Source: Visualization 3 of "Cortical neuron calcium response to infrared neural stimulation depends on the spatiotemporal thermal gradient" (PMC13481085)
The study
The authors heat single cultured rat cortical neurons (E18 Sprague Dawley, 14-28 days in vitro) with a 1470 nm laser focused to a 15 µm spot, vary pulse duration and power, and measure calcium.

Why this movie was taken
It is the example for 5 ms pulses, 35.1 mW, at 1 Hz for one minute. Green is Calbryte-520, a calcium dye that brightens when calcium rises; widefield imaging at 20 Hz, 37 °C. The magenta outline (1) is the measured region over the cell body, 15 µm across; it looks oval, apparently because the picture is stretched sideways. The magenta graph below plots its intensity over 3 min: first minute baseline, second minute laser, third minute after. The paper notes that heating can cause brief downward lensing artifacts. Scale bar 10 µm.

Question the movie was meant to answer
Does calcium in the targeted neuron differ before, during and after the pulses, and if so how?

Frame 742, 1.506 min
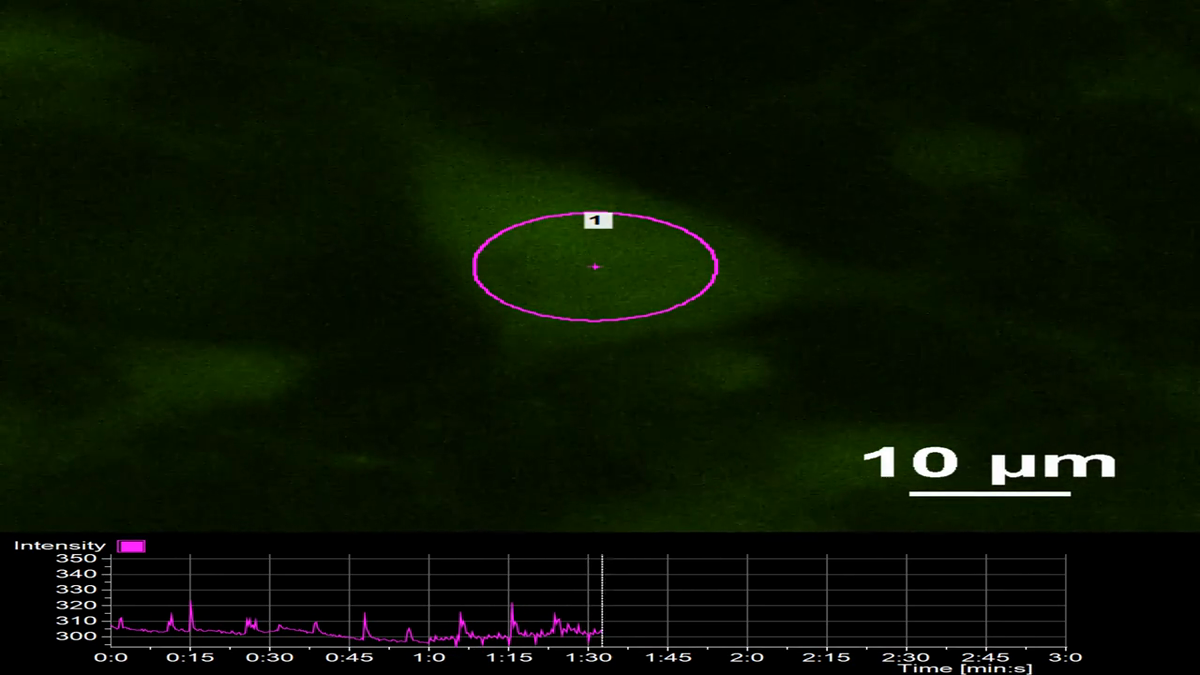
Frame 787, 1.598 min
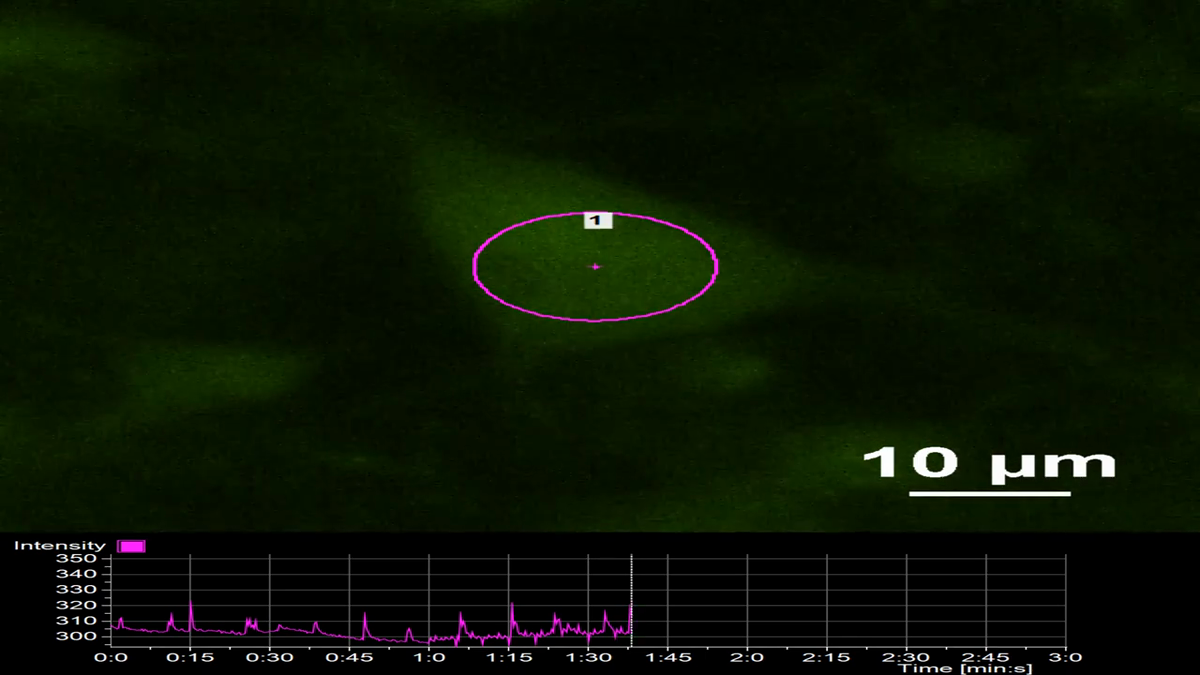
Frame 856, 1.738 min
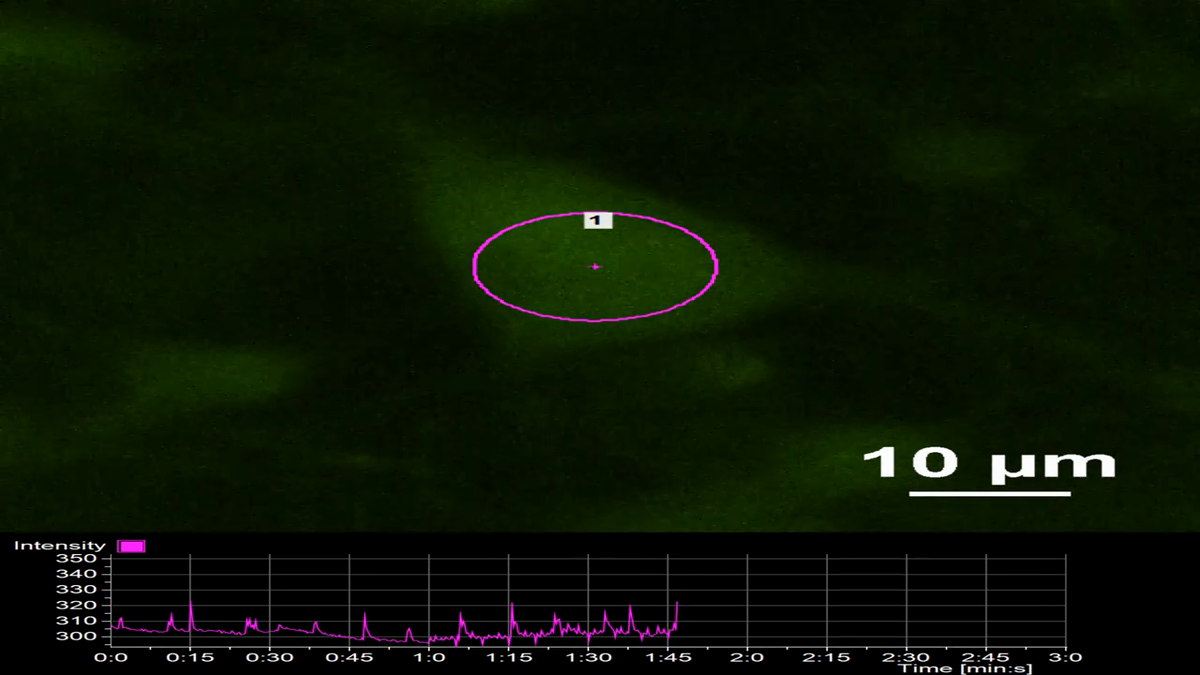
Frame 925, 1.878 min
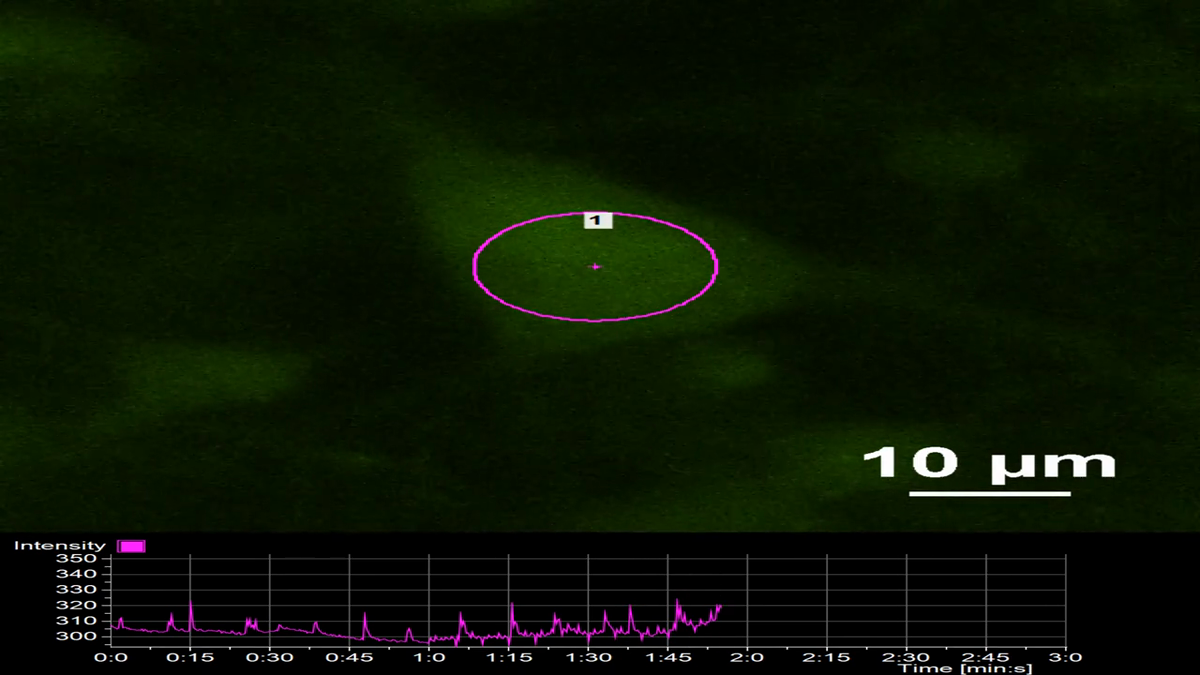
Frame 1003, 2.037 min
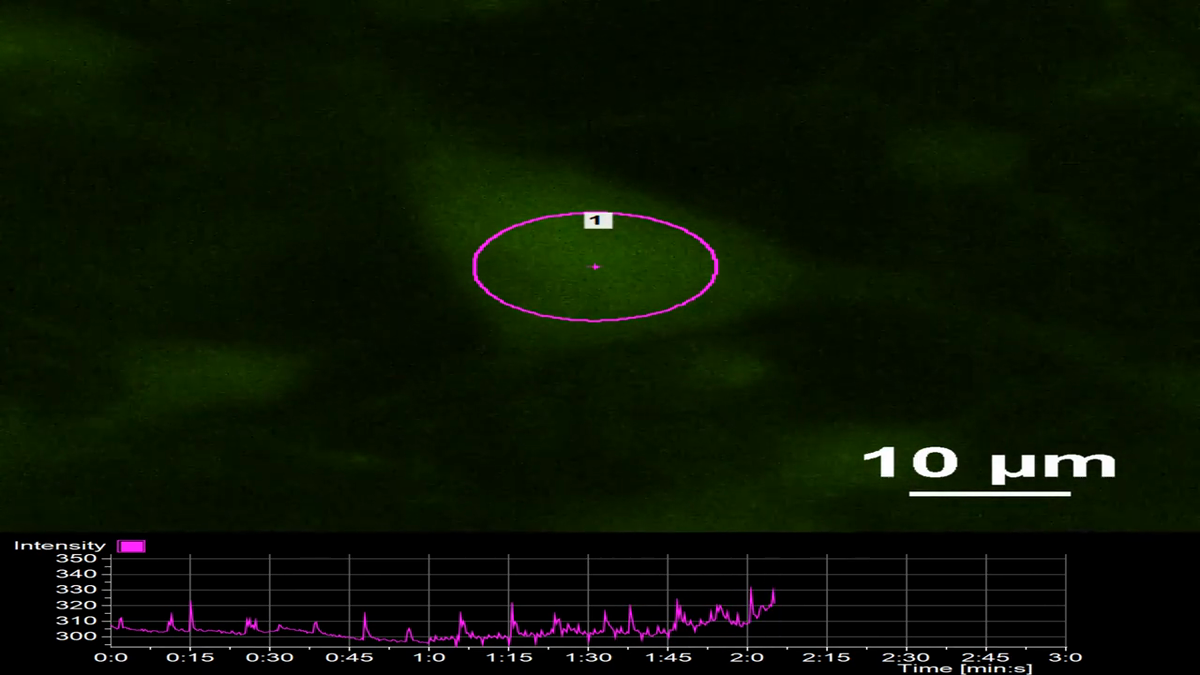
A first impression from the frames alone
Calcium floor in the heated soma surges only after about 45 pulses, following a long plateau. Seen: the quiet level rises from 296-297 to about 301-303 early in the pulses and holds there for tens of seconds. After the burst near 1:47 it stays at 308-310, then reaches 317-320 by about 1:54, while the dendrite base and neighbours keep fading. Established: constant pulses that only added a fixed calcium load against pumps should level off to a steady state. Inference: a slow process may cross a limit, such as full mitochondria or ER, calcium-induced release, IP3 build-up or growing depolarization. The 1:47 burst may have supplied the trigger. One cell, with no sham recording.

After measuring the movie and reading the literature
Heated spot keeps brightening and stays bright
In this one neuron the resting calcium-dye signal rises from the first laser pulses, only within a few micrometres of the heated spot, and stays raised for the minute after the laser; a distinct late surge after about 45 pulses is visible but cannot be told from a smooth speeding-up.

The claim that fails first: a calcium floor that holds, then surges after about 45 pulses. It is one cell, and the bend near pulse 43 depends on the reference chosen: p=0.03-0.04 using neighbours, but 0.07 (line) and 0.27 (smooth curve) using the cell's own apical cytoplasm. Three of six control regions in the same movie give equally small p values in at least one comparison, and neither other movie passes (0 of 2). The rise does look slower between pulses 25 and 45 and faster after, but a smooth speeding-up is not excluded.

What is solid is the rise itself. The graph floor goes from 296.5 before the laser to 301-303 at 75-105 s, 308-309 at 110-120 s and 314 at 120-130 s, while neighbours, the dendrite base and the outer cytoplasm fade. It begins with the first pulses. The quoted 317-320 at 1:54 is a burst peak, not a floor. The 1:47 burst is shared by the whole field; it carries a step of +0.056, but a later burst as the pulses end carries +0.177 and the one between only +0.009.

The single outline hides where the rise is. It forms a dome on the laser spot, about 4 um in sigma, almost gone 9 um away inside the same cell. It neither spreads nor vanishes in the 55 s after the laser. A spot-centred lasting rise is also present in both sister movies, so 3 of 3 cells, one per pulse duration.

Cause is untested here. Free calcium should even out within about a second (inference), so either a local source is still running or the signal is held in a compartment or on immobile dye. The paper's group data favour calcium, since BAPTA in calcium-free medium abolishes the rise, and link larger rises with propidium uptake. A related paper argues that small nanopores would close too fast to explain persistence, which counts against simple pores. Stores, membrane entry and bound dye cannot be separated in this movie, and there is no sham movie.

The source paper already reports and plots the basal rise, with similar accelerating, step-like traces in Figs. 1E and S2, and had a sham group. All main figures were viewed; I found no spatial profile or pulse-number delay discussed. The surge is therefore ordinary variation within a reported response. The local dome is the one lead, to be tested with a calcium-insensitive dye, a nuclear marker and line profiles in sham, BAPTA and heated cells.

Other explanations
1. Threshold process (full mitochondria/ER, calcium-induced release, IP3), the reader's idea: about 8%. For: bend near pulse 43, largest slope after 45. Against: bend not robust to the normaliser, 0 of 2 other movies significant, rise from pulse 1. No store is observed.
2. 1:47 burst as the trigger: about 7%. For: a step of +0.056 there, above the pre-laser range. Against: field-wide burst; the later 120.7 s burst gives three times the step; one event.
3. Dye or optical change (heat-bound dye, thickening, focus): about 15%. For: fixed dome, no spreading. Against: BAPTA abolishes the rise in the paper's groups; burst ratio core/outer cytoplasm was about 1.24 before, 1.6 in most of the laser minute, 1.17 after (7, 7 and 3 bursts; two late bursts at 3.9 and 2.4), while baseline stayed high, so a lasting gain change is not favoured.
4. Network drive alone: below 3%. Neighbours share bursts but not the floor rise.
5. Bleaching drift or noise for the whole rise: below 3%; pre-laser wander of the core is about 3%, the rise over 20%. For the late bend only, noise is a serious rival.

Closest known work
PMC13481085 (source, opened): same basal rise, plotted with similar acceleration in Figs. 1E and S2; nearest known result. Left as new: only the dome inside the soma and its failure to spread.
PMC13557455 (passages opened): infrared on cultured cortical neurons; lasting somatic rise (13.3%, 7.8%), spine activity rising with number of exposures; argues small nanopores close too fast to explain persistence, which weighs against one form of leak. Differs: 360 um spot, 5 exposures, no within-train time course.
PMC8105372 (passages opened): in vivo trains, no baseline increase.
PMC9393153 (passages opened): focal 1475 nm summation in sensory neurons; threshold transients.
PMC9227360 (passages opened): focused infrared laser lets propidium iodide into single CHO cells; no calcium time course.
PMC9313431 (abstract only): delayed calcium deregulation under glutamate, a known late second rise.

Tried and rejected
Saturating exponential (fixed load): no better than a line, BIC -379 vs -383; quadratic -392, one bend -402.5, two bends -406, but residuals are correlated (lag-1 about 0.6), so BIC overstates the bend. Bend test repeated with four normalisers, six control regions, the pre-laser minute (p=0.10) and both other movies: not robust. Bursts as the sole step maker: uneven. Post-laser return of the raw trace as full recovery: rejected, partly bleaching. Graph time used because frame times run up to 3 s early. Vis. 5 core clips from about 105 s. Vis. 4 divided by a fast-fading neighbour seemed to keep rising after the laser; divided by its own cytoplasm it is flat. One script failed and was rerun.

